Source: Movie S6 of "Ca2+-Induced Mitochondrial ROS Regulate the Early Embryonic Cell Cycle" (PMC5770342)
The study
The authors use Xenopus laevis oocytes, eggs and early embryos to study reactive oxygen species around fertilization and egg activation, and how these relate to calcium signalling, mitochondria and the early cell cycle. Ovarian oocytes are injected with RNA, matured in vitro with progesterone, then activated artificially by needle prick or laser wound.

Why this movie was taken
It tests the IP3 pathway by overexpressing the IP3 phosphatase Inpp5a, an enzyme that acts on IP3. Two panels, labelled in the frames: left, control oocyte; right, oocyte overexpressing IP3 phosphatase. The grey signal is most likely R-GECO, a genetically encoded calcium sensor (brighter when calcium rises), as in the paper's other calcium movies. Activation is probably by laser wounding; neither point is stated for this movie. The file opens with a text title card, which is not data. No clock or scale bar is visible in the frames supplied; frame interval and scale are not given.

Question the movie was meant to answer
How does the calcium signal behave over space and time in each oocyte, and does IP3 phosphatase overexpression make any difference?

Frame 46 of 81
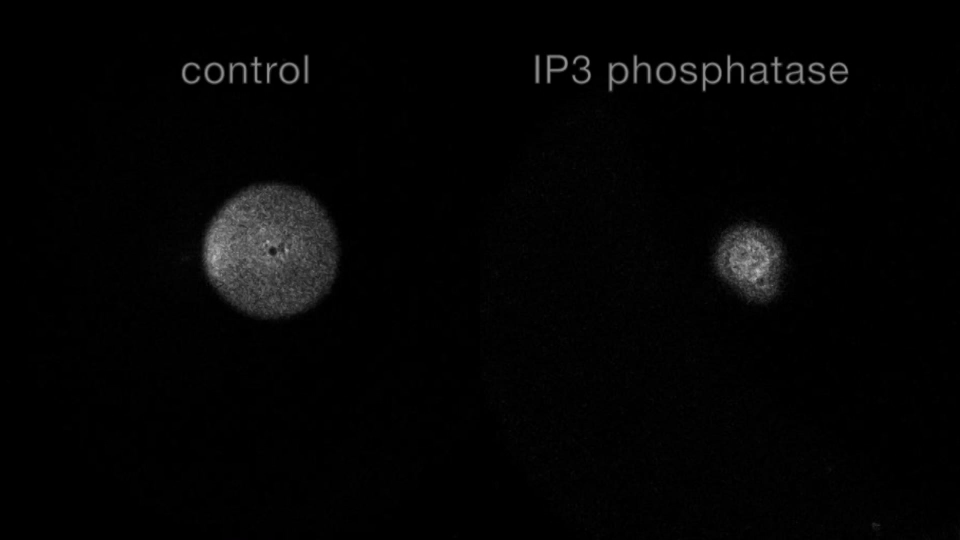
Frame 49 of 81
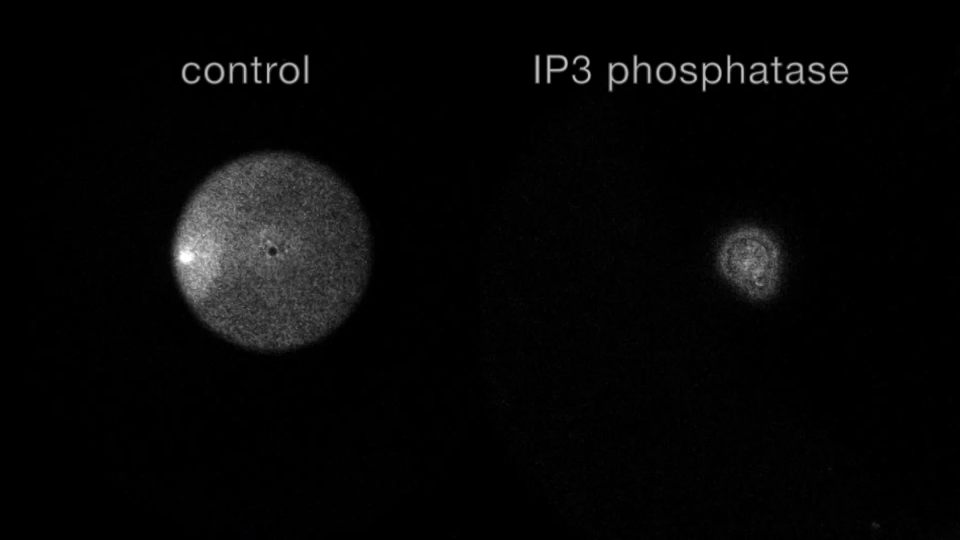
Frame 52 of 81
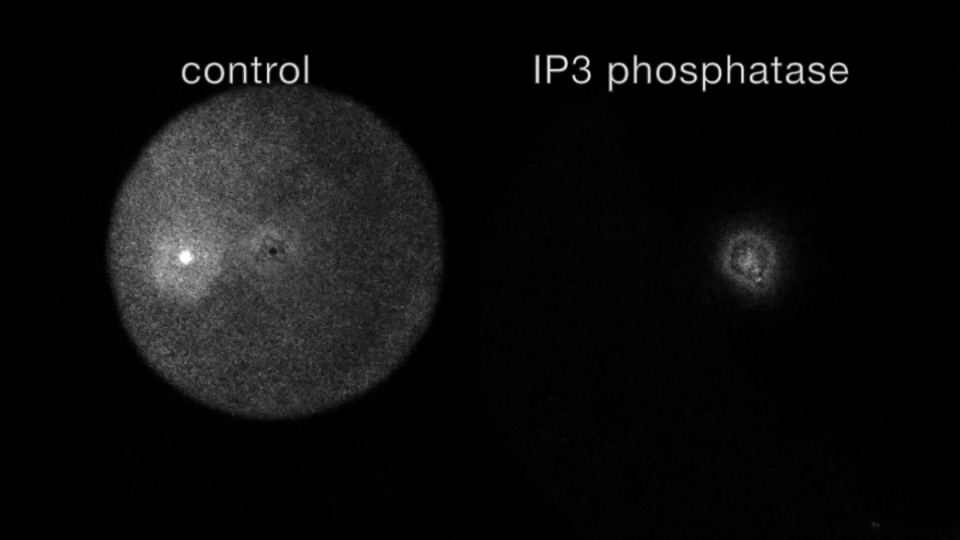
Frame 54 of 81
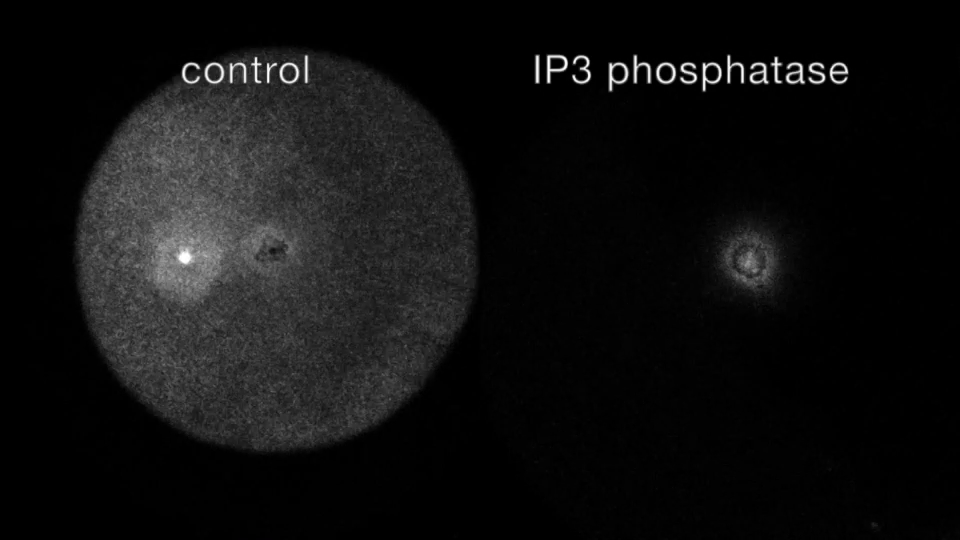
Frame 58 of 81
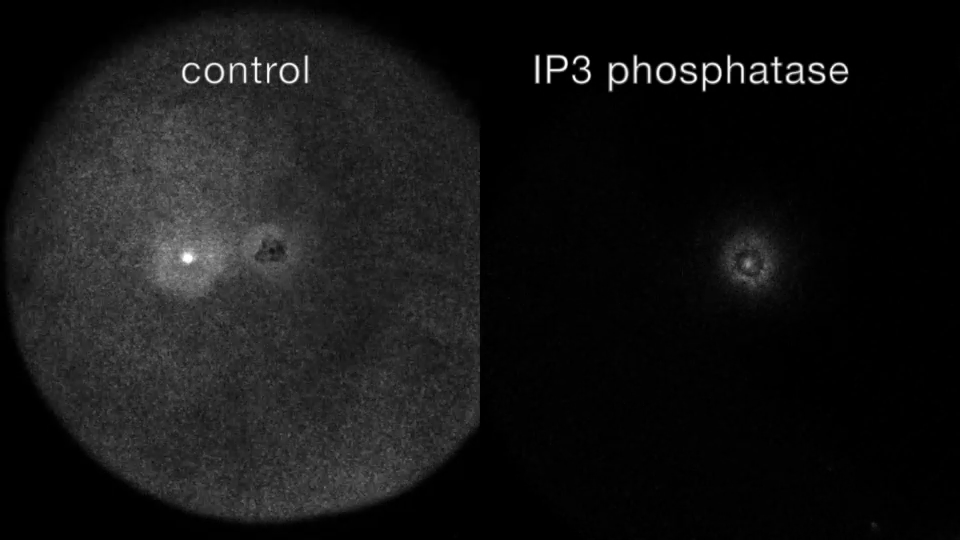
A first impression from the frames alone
Inpp5a egg starts a rise almost as wide as the control's, then stalls: possibly an aborted wave. In the first image after wounding the two rises are similar in width, the Inpp5a patch only slightly smaller. By the next images the control disc has grown strongly while the Inpp5a patch has barely widened, and its early edge looks fairly well defined rather than smoothly graded. Established: excitable media need a minimum active area and enough IP3 ahead of the front. Inference: the Inpp5a cell may ignite release near the wound and then fail to sustain it as phosphatase removes IP3, instead of showing influx and diffusion alone. One sampling interval, pigment and different wound shapes leave simple influx possible.

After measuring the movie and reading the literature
Calcium patch at wound barely spreads
In the one frog egg shown with an enzyme that destroys the messenger IP3, the wound still lights up with a bright, fairly sharp calcium patch, but it is almost full size in the first image, so the movie cannot tell a wave that failed from calcium let loose by the wound itself.

The tests that would decide the matter cannot be run on this movie: imaging inside the first interval, IP3-receptor block, calcium-free medium on Inpp5a eggs, matched wounds and repeated eggs. There is 1 Inpp5a egg.

The observation holds in that egg. After wounding, the control's disc sweeps outward while the Inpp5a egg brightens only at the wound. The frames are doubled, so frames 44-49 are three images. Radii are 35.6, 37.2 and 36.9 px for Inpp5a and 39.5, 68.1 and 99.6 px for control. The bright edge moves 1.7 px, then stops, against 28.6 px in the control. Its early width, 7-11 px, is near that of control fronts (6-8 px). In contrast, 11 of 11 mature wounded R-GECO eggs with neither Inpp5a nor EGTA spread.

The cause remains open. Equal first width says little, because 5 eggs that made full waves had first radii from 26 to 89 px. A defined edge is not specific: the 1 EGTA egg, in nominally calcium-free medium, has one on a patch that does not spread. The 1 immature oocyte shows a stall in progress, 44.8 to 67.7 px with shrinking steps. The Inpp5a egg shows almost none of this and keeps a lobed outline (overlap 0.89-0.92).

Several measurements go against the reading I favour. The Inpp5a patch grows slightly and its signal rises 8% at frame 46, as the end of a short wave or continuing entry would. It is wider than the EGTA patch, which shrinks. At a low grey level it creeps from 39.4 to 47.2 px, as diffusion would. Late halos are ambiguous because the mCherry egg develops one.

I put local wound-driven calcium, almost complete before the first image, at about 55%, an aborted IP3 wave at 25%, influx plus diffusion at 15% and an optical signal at 5%. These are judgements; what is seen is only a patch that barely spreads.

The source says the wave was 'completely abolished'. Figure 2 plots ROS only, and the passages read in both PDFs do not describe the patch. The nearest opened paper, PMC4300085, already covers abortive waves near threshold IP3 in Xenopus oocytes. What would be left as new is the wounded Inpp5a setting, if a wave were shown there.

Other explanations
1. Aborted IP3-dependent wave (first reader), about 25%. For: small outward step and rising signal at frame 46, edge width 7-8 px at 46-48 like control fronts, patch wider than the EGTA one; abortive waves are described near threshold IP3. Against: the 1 immature oocyte shows a stall that is sampled (44.8, 54.8, 62.2, 66.2, 67.7 px, round), and the Inpp5a egg shows only a 1.7 px step and a lobed outline. Its run, if any, was almost wholly before the first image. One immature oocyte is not a rule for all aborted waves, and that its disc is itself an IP3-dependent wave is inferred.
2. Influx plus diffusion, about 15%. For: the grey-level-8 radius creeps out 7.8 px over five images and the edge broadens. Against: the first profile has a defined edge rather than a graded skirt, and levels 20 and 30 do not creep after frame 46. The late halo is weak evidence, since the mCherry mature egg (no calcium sensing) also gains one: 54 to 86 at 40 px.
3. Mainly optical or non-calcium wound signal, about 5%. For: the mCherry wound brightens about 4-fold at its centre. Against: the Inpp5a patch rises more than 100-fold over a near-zero baseline, though a clipped baseline inflates this.
4. Equal first width as evidence of shared ignition: not informative. First-image radii in 5 mature wave-positive eggs shown at similar panel scale are 26.3, 38.8, 39.5, 48.2 and 89.4 px. Scale is not given and wound-to-image delay is unknown, so equal width neither supports nor refutes a shared start.

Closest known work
Nearest, PMC4300085 (opened, passages): a model of abortive and propagating calcium waves that cites Xenopus oocytes with caged IP3 showing abortive waves just below threshold. Same: the proposed mechanism and cell type. Differs: no wound, no phosphatase. Left as possibly new: only the setting, a wound in an Inpp5a-overexpressing mature egg; and that a wave occurred there is untested.
PMC6684793 (opened, passages): immature vs mature Xenopus signals; saltatory waves can eventually fail to propagate. No wound or phosphatase in the passages read.
PMC4227238 (opened, passages): review; heparin prevents calcium-dependent fertilization events. No local patch in the passages read.
PMC6028574 (opened, passages): calcium channel remodelling in maturation; background.
Not openable: PMC1171599 (Marchant 1999) and PMC2113661 (Busa 1985). Larabell and Nuccitelli 1992, cited by the source for IP3, was not read and could hold closer data.

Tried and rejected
Edge definition as proof of a wave: rejected, the EGTA patch has a similar edge width. Late halo as proof of diffusing calcium: rejected as proof, the mCherry egg grows one too. Equal first width as proof of shared ignition: rejected, first radii range from 26 to 89 px in 5 eggs. EGTA patch as an exact twin of the Inpp5a patch: rejected, it shrinks while Inpp5a grows. A fully static Inpp5a patch: rejected, +1.7 px at level 20 and continued creep at level 8. Plain diffusion for the immature disc: not favoured, the increments of radius squared fall (996, 866, 514, 201). Data halved by duplicated frames. Control radii after frame 52 by thresholding are cut by the crop (radial profiles used instead). S7 panels are smaller, so their radii were used only to see spreading.

